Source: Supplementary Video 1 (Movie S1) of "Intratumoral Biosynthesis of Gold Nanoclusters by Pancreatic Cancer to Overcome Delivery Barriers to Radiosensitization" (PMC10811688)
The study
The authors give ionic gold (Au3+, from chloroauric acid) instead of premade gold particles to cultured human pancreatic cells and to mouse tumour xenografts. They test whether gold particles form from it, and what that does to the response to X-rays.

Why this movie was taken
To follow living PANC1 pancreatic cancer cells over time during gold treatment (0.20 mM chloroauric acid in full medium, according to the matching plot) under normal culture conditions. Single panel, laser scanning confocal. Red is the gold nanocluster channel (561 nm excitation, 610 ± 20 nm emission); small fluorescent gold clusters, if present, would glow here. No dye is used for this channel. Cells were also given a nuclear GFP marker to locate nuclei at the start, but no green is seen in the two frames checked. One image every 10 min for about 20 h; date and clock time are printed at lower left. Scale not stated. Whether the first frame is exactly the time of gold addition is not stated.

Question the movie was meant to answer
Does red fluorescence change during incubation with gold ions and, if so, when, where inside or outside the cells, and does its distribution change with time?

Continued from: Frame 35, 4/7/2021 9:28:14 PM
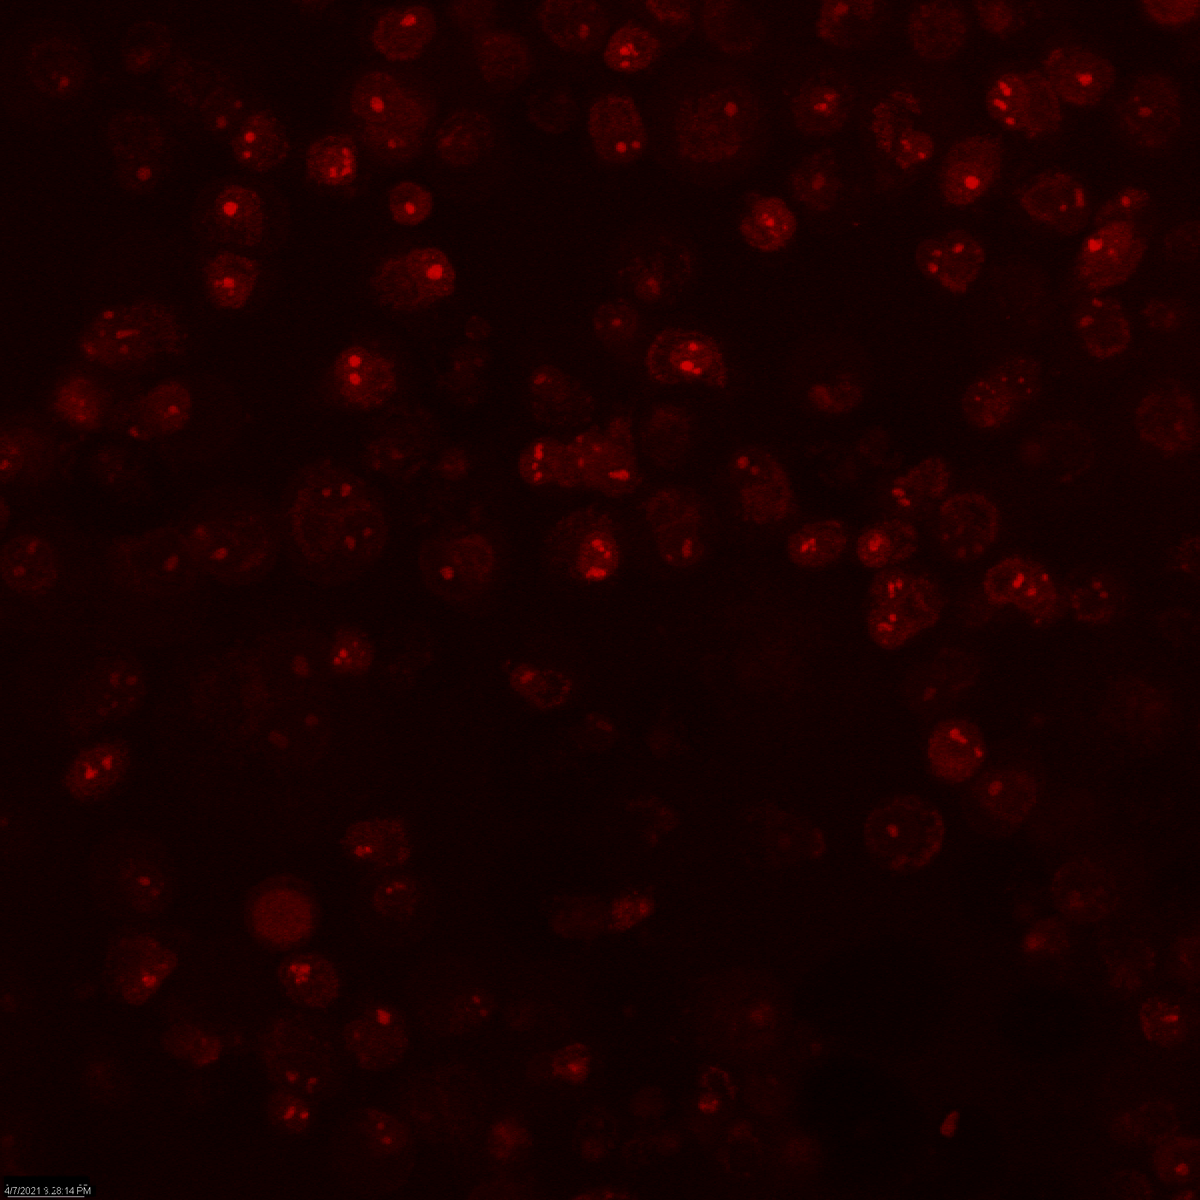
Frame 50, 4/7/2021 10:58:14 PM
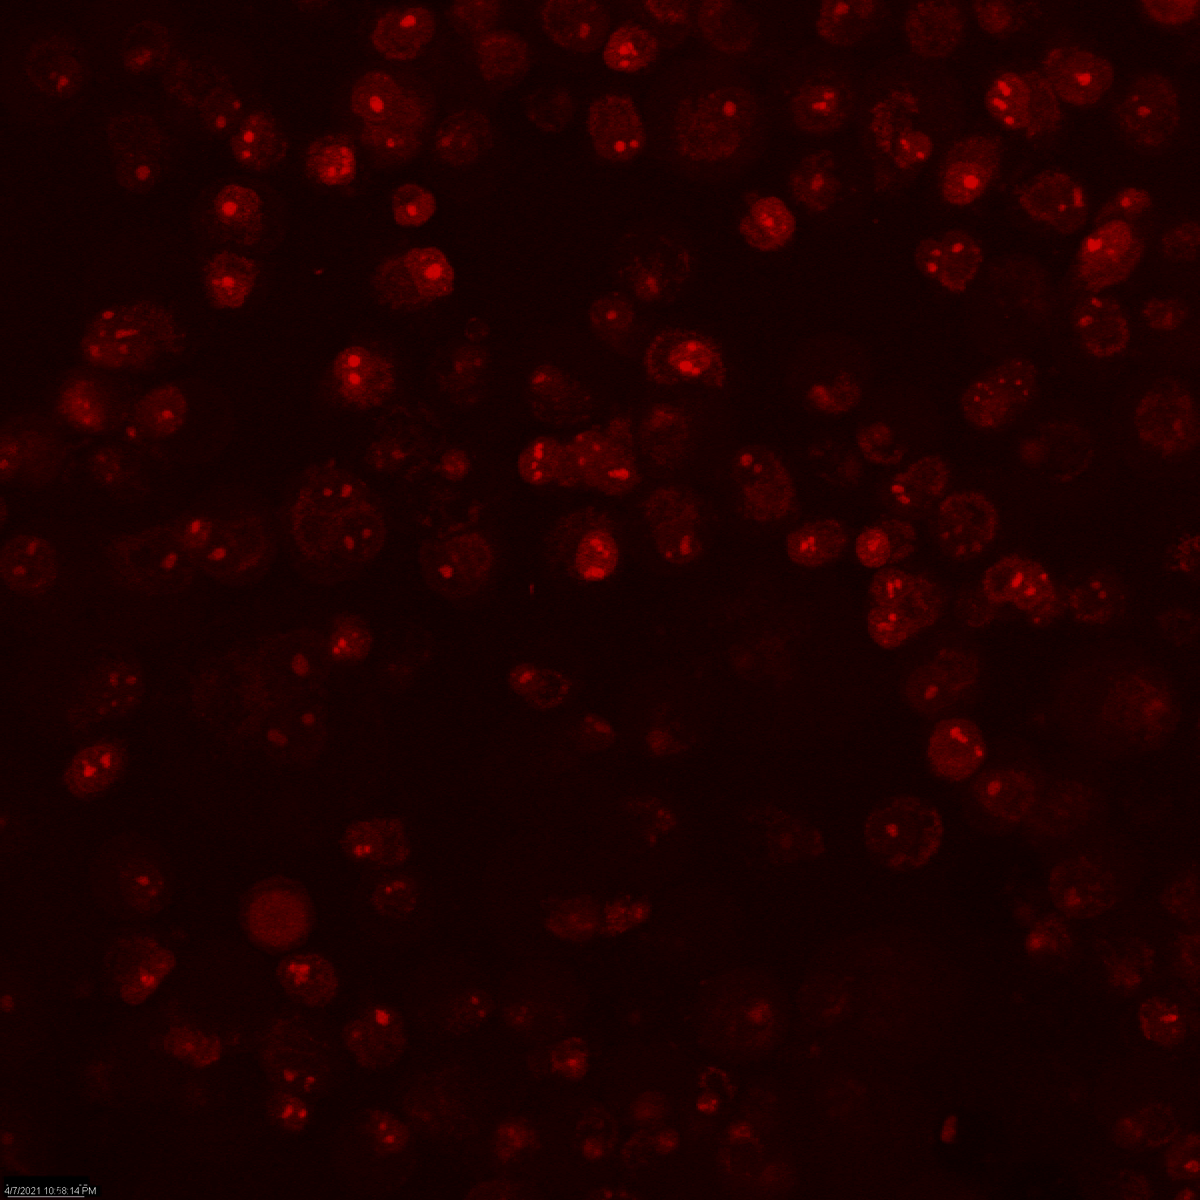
Two of the large PANC1 cells toward the lower right, dark until now, lose their exclusion of the medium and fill with gold-consistent signal. The upper one passes from darker to brighter than its surroundings at about 9:30, the lower one about an hour later, and each fills across its whole width within roughly one to two hours, revealing small bright bodies inside. Neighbours stay in focus and other dark cells have not yet followed, so a focus or gain change is unlikely. A membrane that becomes permeable, or a cytosol that has used up its protective thiols, would let gold bind everywhere at once; the movie does not separate these. Their presence as dark shapes beforehand means they are cells, not newly formed blebs.

The other cells gain about another quarter. Foci stay fixed, but the glow around them rises slightly faster, so many stand out less. Their densest sites, probably nucleoli, may be nearing saturation while nucleoplasmic protein keeps binding gold, although the brightest foci are also nearing the display limit. Nucleolar proteins dispersing under stress could look similar.

The medium brightens slightly but remains far below the cells. The evenly filled round cell keeps its place and shape; two and a half hours without progression argues against normal mitosis, but not against arrest or death. I see no clear division.

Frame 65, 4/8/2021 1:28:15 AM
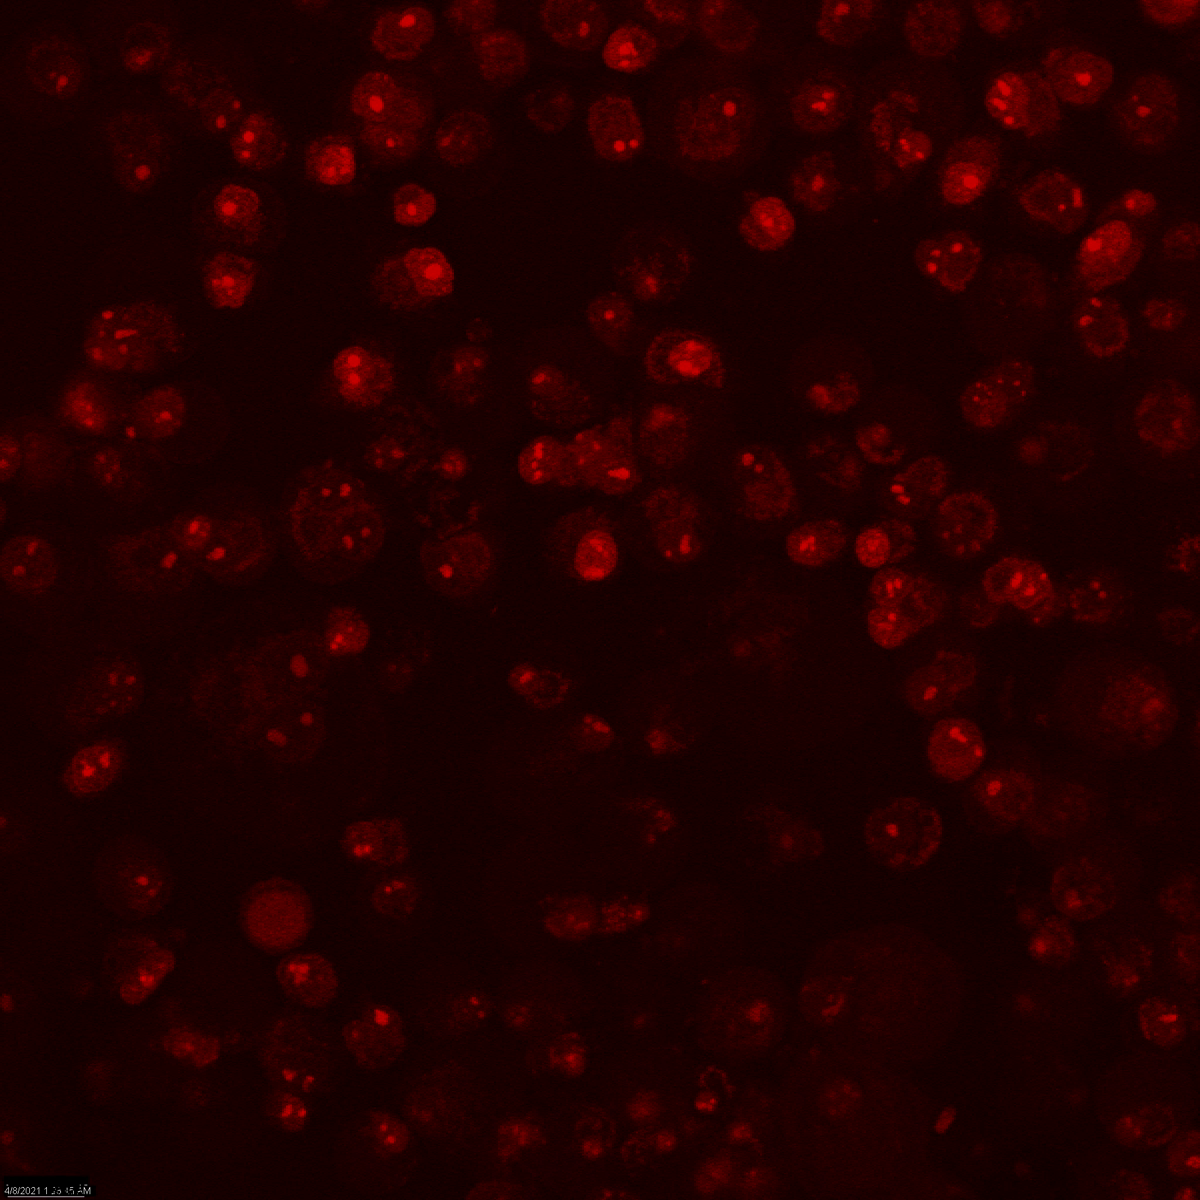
The last dark PANC1 cells now fill, while pale outer compartments, probably cytoplasm, build up in the others. Toward the lower right a smaller dark cell passes medium brightness soon after 11 PM and another reaches it only about now, so loss of exclusion is staggered by hours even between neighbours. That favours each cell crossing its own threshold, in membrane integrity or thiol reserve, over a change in the medium.

The two large cells that filled earlier are now smooth discs, each with a small brighter body inside. This nesting strengthens the nuclear and nucleolar reading, with cytoplasmic protein probably a weaker gold-binding site. Their edges lie roughly a tenth farther out than those of the dark shapes they replaced, so modest swelling may have accompanied the filling, as in other cells losing volume control; the dark outlines are too irregular to be sure.

Nucleus-like bodies elsewhere gain about a fifth, so they have not stopped. Several foci lose contrast as the glow around them fills in, helped by the display limit in the brightest. Almost nothing moves now: tracked bodies keep their places to within about a tenth of their width. The evenly filled round cell keeps its shape while still brightening, making lasting arrest or death likelier than a pause.

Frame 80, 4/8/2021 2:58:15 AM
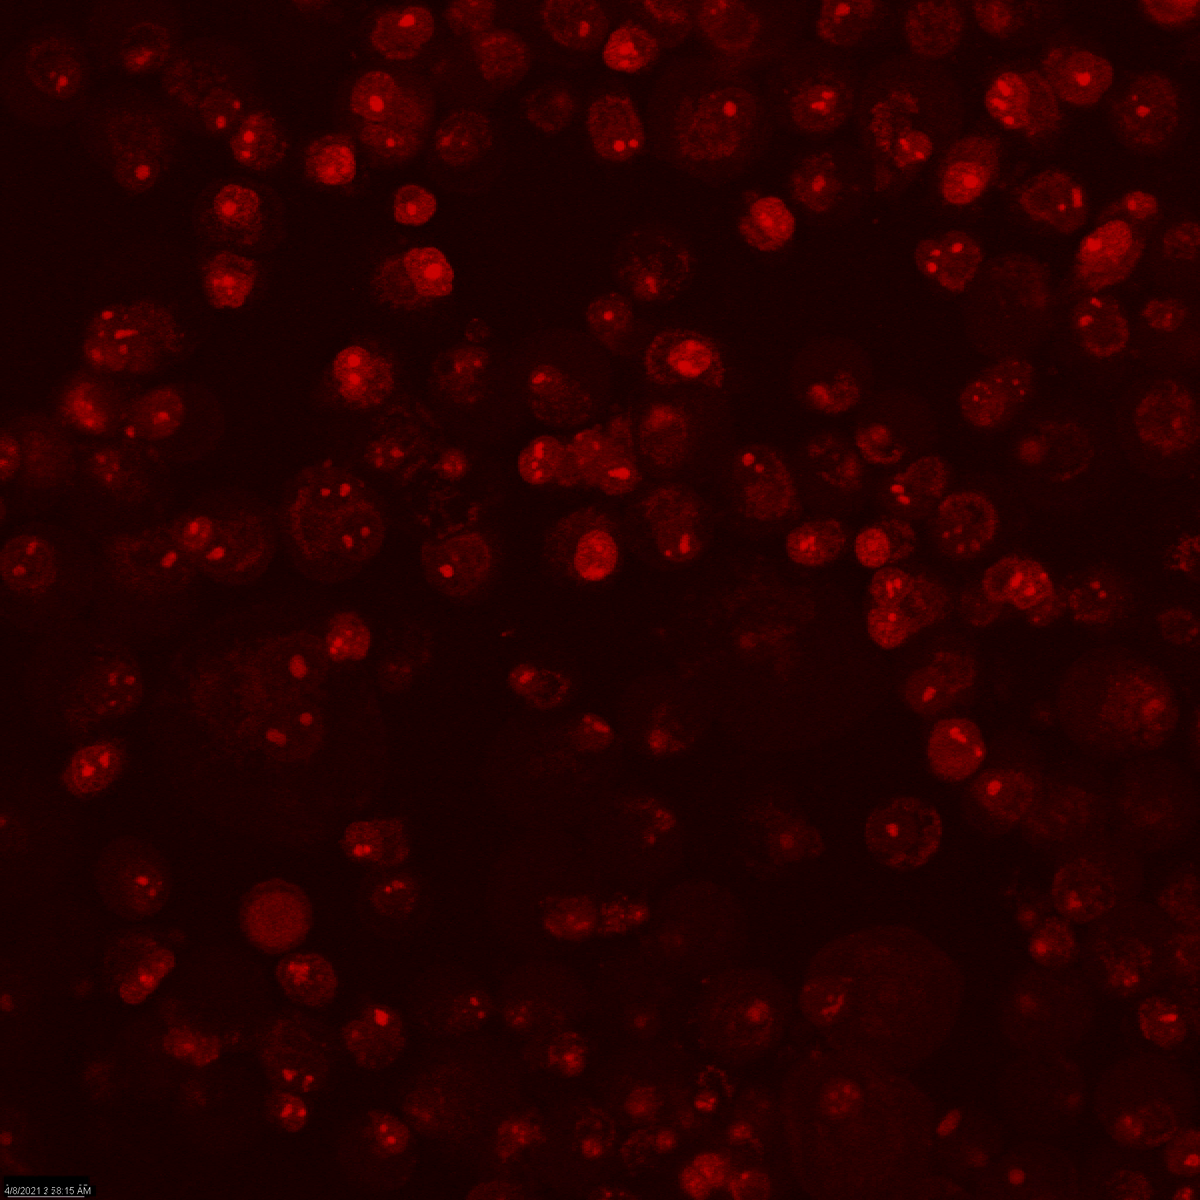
The PANC1 cells gain signal more slowly, with the pale outer compartments rising fastest in proportion: over two and a half hours the nucleus-like bodies add about a tenth, while the large upper disc adds about a third. The densest sites may be approaching the end of their accessible thiols, or little reactive gold may remain there. Fluorescence could also slow if clusters grow into larger, non-fluorescent particles, which this channel would miss. The brightest foci look unchanged partly because they are close to the display limit; dimmer foci are still rising, so this is a slowdown and not a finished reaction. The medium also creeps up, to a level still well below the cells.

The large discs toward the lower right become clearer without widening, and no cell there is now darker than the medium. Any swelling therefore happened around the time they filled, and what continues is signal gain. Weak gold binding to dilute protein in cells that have lost their barrier would fit.

One body at the bottom edge brightens and seems to shift, perhaps a loose cell settling into focus. Elsewhere, foci and cells hold their places, and the evenly filled round cell persists, consistent with lasting arrest or death but not proof of it.

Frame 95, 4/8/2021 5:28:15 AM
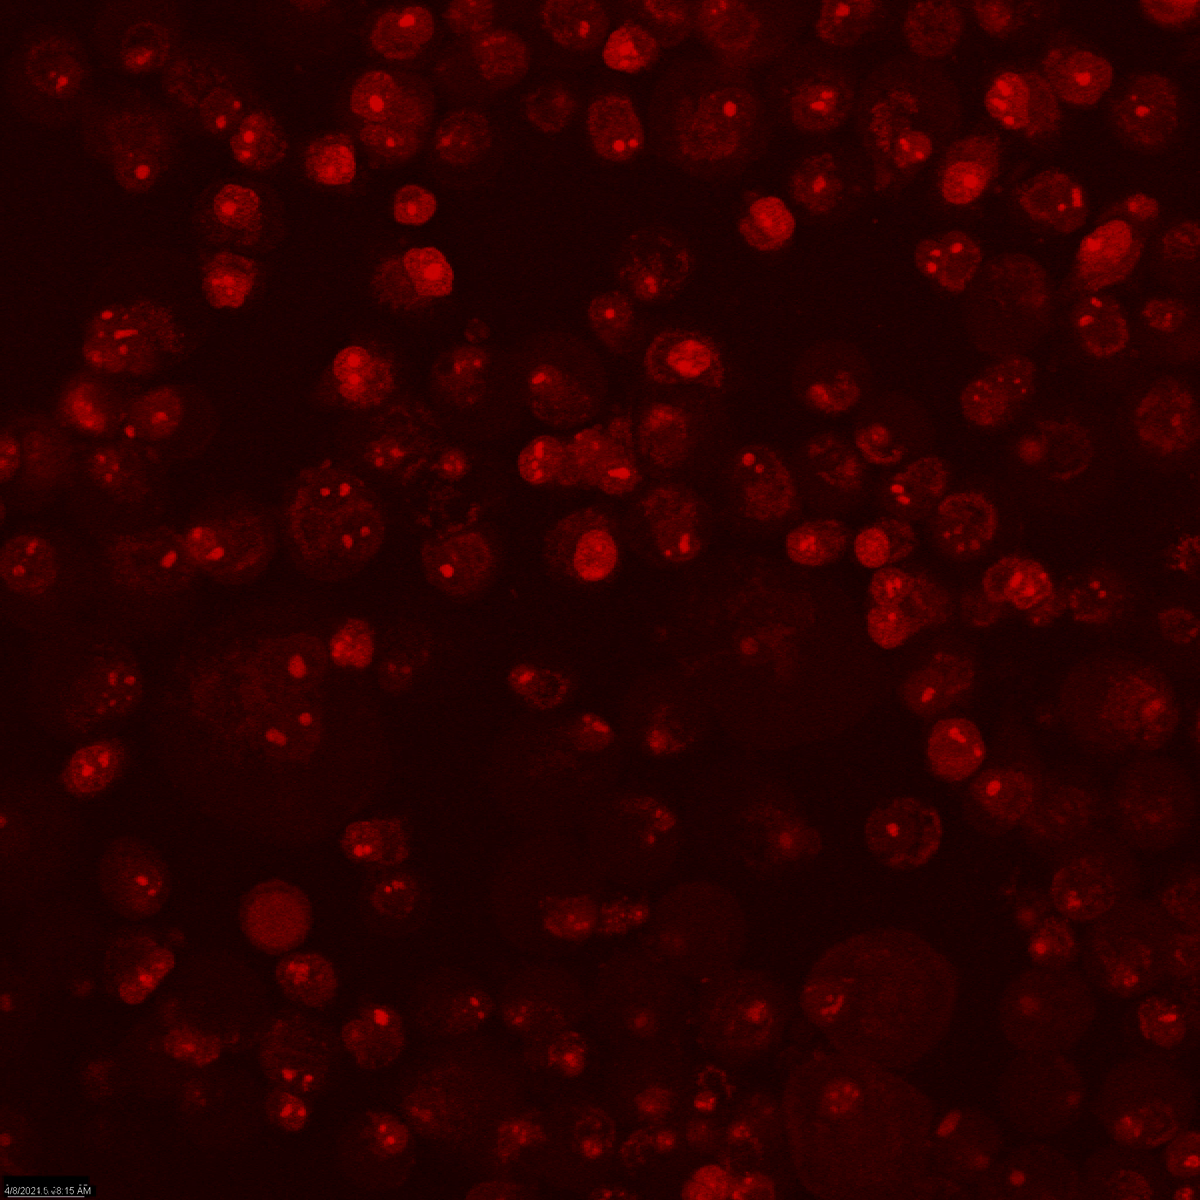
The PANC1 cells continue the slow late phase: over two and a half hours the nucleus-like bodies gain a little under a tenth, and the pale outer compartments about a fifth. This fits dense sites that are nearly filled and dilute cytoplasmic protein that still has free thiols, though growth into non-fluorescent particles is still possible. Most foci stay recognisable in the same arrangement, but stand out less as the glow around them rises; in the brightest, the display limit exaggerates this.

Several very large discs stand out better without widening. The one left of centre encloses a granular region and several fixed foci, which makes it more likely to be a whole spread or swollen cell than a detached bleb; its faintness probably reflects dilute cytoplasmic protein.

A small bright body left of centre slides slightly against its neighbour, and probably shifts passively as a loosely attached cell, since the rest hold position. Still no clear division or migration appears, and the evenly filled round cell keeps its place and shape, so lasting arrest or death remains the likeliest reading without a viability marker. In mouse fibroblasts in full medium, chloroauric acid had no significant effect on viability up to 0.10 mM but cut it by more than 80% at 0.25 mM and above [PMC9284136]; the 0.20 mM used here lies between.

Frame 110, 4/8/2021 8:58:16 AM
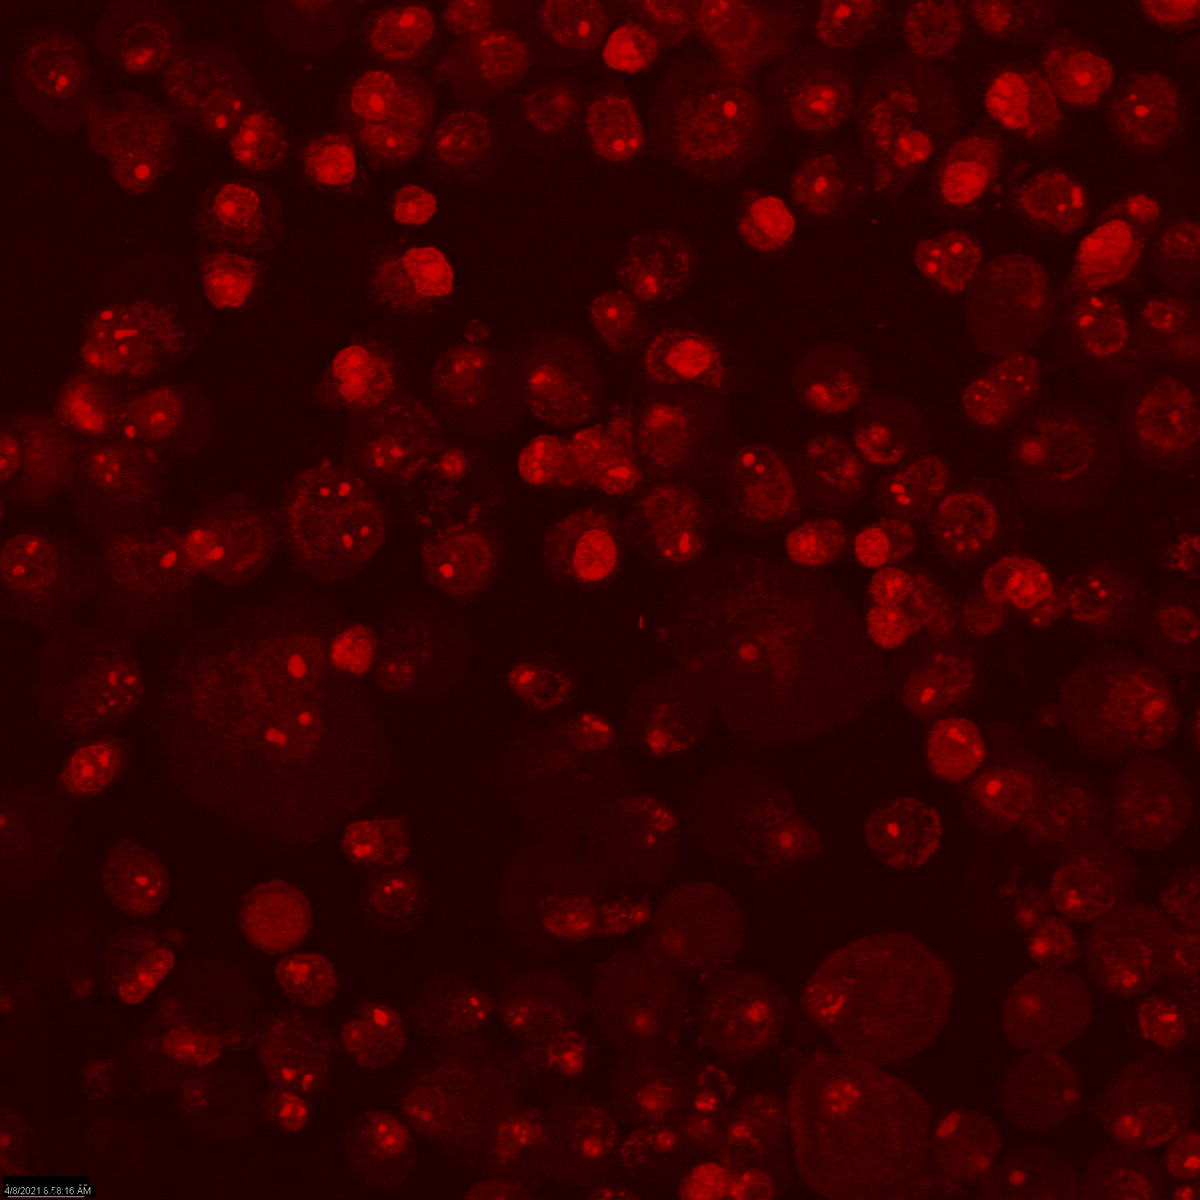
The PANC1 cells and their surroundings all gain signal again, so the reaction has not reached a plateau. Nucleus-like bodies rise by about a sixth over two and a half hours, the pale outer compartments by about two fifths, and the medium by about a quarter, its largest step so far. Dilute cytoplasmic protein is probably still binding gold. The medium's rise could mean clusters forming on serum or released protein outside the cells, stray light from the bright cells, or a small instrument change; a uniform offset would not explain why the discs gain contrast. Faint discs become distinct from one another, especially toward the lower right, and a curved, granular cell right of centre proves to lie inside a broad halo that was barely visible before.

The two largest lower-right discs sharpen and draw in slightly, which argues against ongoing swelling and fits slow shrinkage of dead or cross-linked cells, though a small focus change could contribute. Gold bound to thiols may be holding proteins in place: ionic gold has been reported to fix cells in earlier work [PMC7483505], which would also explain the foci's fixed arrangement for hours. Still no clear migration or division appears, and the evenly filled round cell keeps its place and shape; death remains likely but unproven.

